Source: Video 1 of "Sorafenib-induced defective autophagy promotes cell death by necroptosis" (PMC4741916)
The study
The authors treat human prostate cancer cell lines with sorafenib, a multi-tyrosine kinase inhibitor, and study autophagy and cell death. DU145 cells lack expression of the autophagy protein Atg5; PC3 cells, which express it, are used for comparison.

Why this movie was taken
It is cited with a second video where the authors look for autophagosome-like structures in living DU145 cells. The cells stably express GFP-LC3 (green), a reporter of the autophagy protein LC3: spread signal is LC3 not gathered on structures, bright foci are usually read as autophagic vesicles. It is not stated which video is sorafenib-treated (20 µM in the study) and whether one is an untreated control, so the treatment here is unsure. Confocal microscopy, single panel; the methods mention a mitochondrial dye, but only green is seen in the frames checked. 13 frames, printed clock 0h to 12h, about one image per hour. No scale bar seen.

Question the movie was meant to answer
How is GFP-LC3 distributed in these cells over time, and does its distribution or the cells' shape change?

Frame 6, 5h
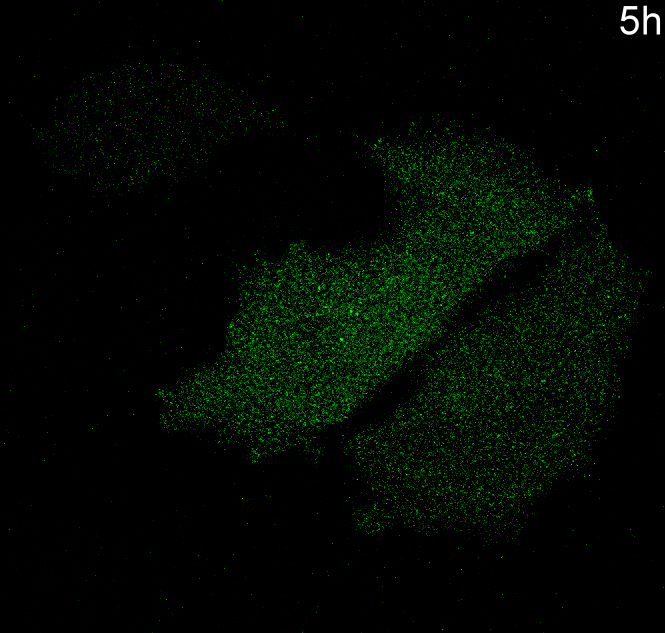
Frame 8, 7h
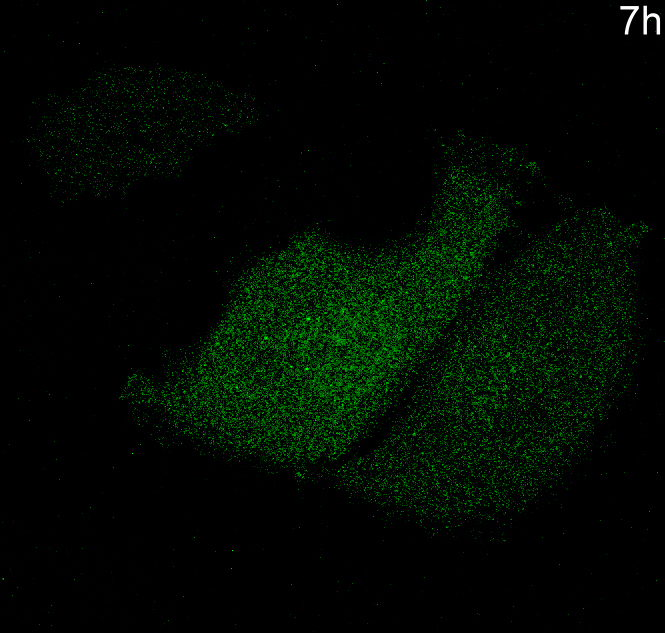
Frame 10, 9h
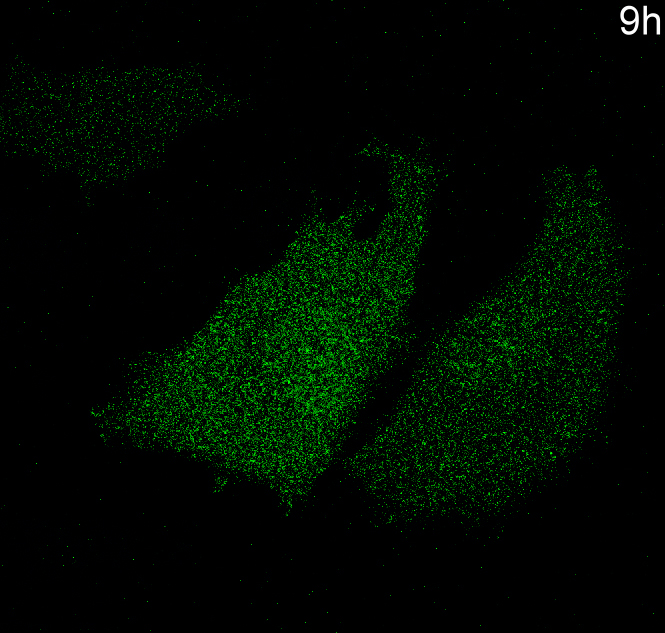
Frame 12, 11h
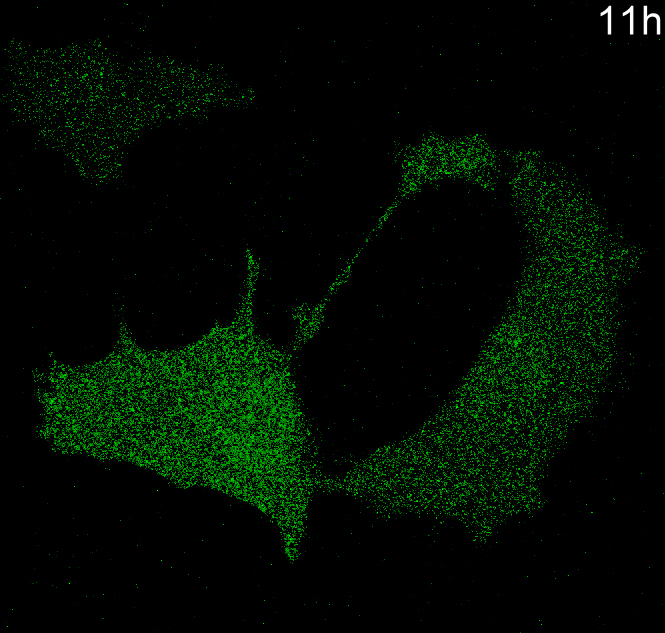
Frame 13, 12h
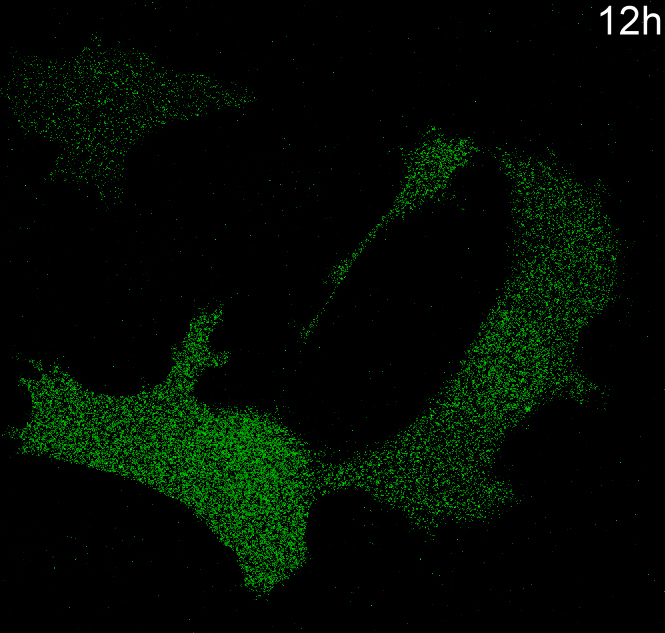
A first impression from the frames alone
A spread cell appears to tear off a reporter-filled, probably nucleus-free piece of cytoplasm without rounding or blebbing. Seen: the far lobe narrows to a neck (7h to 9h), its end widens into a pad (10h to 11h), and the neck becomes a straight thread. At 12h there is no detectable reporter between thread and body, and the pad still holds diffuse GFP-LC3. Inference: adhesion at the far end outlasted the connecting cytoplasm, and the membrane resealed on both sides. Established: failed rear release can elongate and fragment migrating cells. A living fragment in an Atg5-lacking line would raise the question of whether impaired turnover of adhesions, some of which is autophagy-dependent in other cells, favours such tearing. This is one event, and the treatment is unknown.

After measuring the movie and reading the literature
Crawling cancer cell leaves a piece behind
In one untreated prostate cancer cell that crawls away from its anchored far end, the connecting thread fades out and a pad of cytoplasm with charged mitochondria, and no visible nucleus, is left behind, a kind of shedding already described in other cells.

What could not be tested comes first. There is no membrane dye, DNA dye, adhesion marker, frame between 12h and 24h, or live Atg5-expressing comparison. Complete severing, resealing, survival and cause therefore stay open, and the count is one event in one of three GFP-positive cells.

What is seen is clear. The far lobe narrows from 188 px at 5h to 44 px at 8h and 13 px at 11h, while the body travels about 150 px away between 9h and 12h. With the neighbouring cell cut away, pad and body are joined in all 18 smoothing and threshold settings at 10h, in 9 at 11h, and in none at 12h. My first claim of a firm link at 11h was too strong: that object was joined through the neighbour.

The 65 px gap is at background along the thread's own direction, 0.14 against 0.17. Other lines do carry more: 1.96 straight to the body and 1.6 in one wedge. Allowing for the many directions tried, the largest residue is borderline (P=0.055), and a tether carrying less than about a tenth of the thread's signal would be missed. Focus also wanders, as the islands at 8h show.

The pad keeps its total GFP between 11h and 12h, though it drops somewhat relative to the neighbour. Figure 2A shows the same field as the untreated control, and its 12h panel has TMRE-stained, hence polarised, mitochondria in the pad and upper thread. No nucleus is visible in the pad; the body has one at 8h. At 24h only a small particle lies near the old site, so lasting survival is not supported.

The sorafenib movie has no such event, but its cells barely move. The authors display the event without comment in the passages read.

The nearest known result is the blebbisome: part of a retracting cell stays attached, its nanotube is severed, and the piece has no definable nucleus and keeps TMRE-positive mitochondria. Blocked rear release also breaks endothelial and HeLa cells. Left as new is one DU145 example. The Atg5 idea has background support, since Atg5-knockout breast cells have large adhesions, but nothing here tests it. I put complete or nearly complete separation at about 75%, and an Atg5 role at about 5%.

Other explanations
1. Still joined by a fine or out-of-plane tether, about 25%. For: focus wanders, residue on some lines, detection limit about 10% of the thread. Against: thread is visible to its tip, its own direction is at background, fan test P=0.055.
2. Later retraction, refusion, uptake or death of the fragment: cannot tell. Fig 2A at 24h has no spread green fragment, only a small yellow-grey particle roughly 75-80 px from the old pad site by eye. This counts against lasting survival as a spread piece, unless it moved.
3. Pad belongs to the neighbour or is a separate small cell, under 5%. For: 6 px apart at 12h. Against: joined to the left cell in 18 of 18 settings at 10h with the neighbour cut away, and a GFP dip to the neighbour.
4. Death-related fragmentation, under 5%. Against: control cell, no rounding or blebbing at hourly sampling, TMRE kept.
5. Sorafenib effect: excluded by the Control label.
6. Failed adhesion turnover from Atg5 loss: untested; neither live movie has Atg5-expressing cells, and release of this form is reported in several other cell types.

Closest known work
Nearest: PMC11906356 (opened, passages), blebbisomes. Same: one retraction event in which part of the cell stays attached, joined by a nanotube that is severed, left behind as the cell moves; no definable nucleus, TMRE-positive mitochondria. Differs: those bleb actively for days; here blebbing cannot be judged from one frame and size has no usable scale. In the passages read prostate lines appear only in references. Left as new: one example in a DU145 cell, in a movie from 2015.
PMC4063953 (opened, passages): endothelial cells with failed rear release elongate, the thin connection breaks, the fragment moves for hours. Same form; caused by bacterial effectors.
PMC7842913 (opened, passages): stabilised focal adhesions impede rear detachment and fragment HeLa cells. Same proposed mechanics, other trigger.
PMC7417463 (opened, passages): Atg5-knockout breast epithelial cells have reduced motility and large mature adhesions; no fragmentation in the passages read.
Not opened, abstracts only: PMC5703610 (autophagy-deficient cells, larger paxillin area); PMC6639931 and PMC4484459 (large oncosomes, prostate), which form by blebbing; PMC11473597 (migrasomes), smaller and on retraction fibres.

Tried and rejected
'Pad joined to body as one object until 11h' (first draft): narrowed, since at thresholds of 7 and above the 11h link runs only through the neighbour. 'Gap residue proves a tether': not supported once 13 directions are allowed for (P=0.055), but not excluded. Pad as part of the neighbour: rejected. Recoil of the thread: not informative at hourly sampling. Unchanged pad GFP as proof of resealing: weakened by the fall against the neighbour. Mitochondria in the movie file: red channel unusable, so read from Fig 2A. Fate from the 24h panel: inconclusive. Four searches for such shedding in DU145 or by tail rupture gave no direct DU145 match.

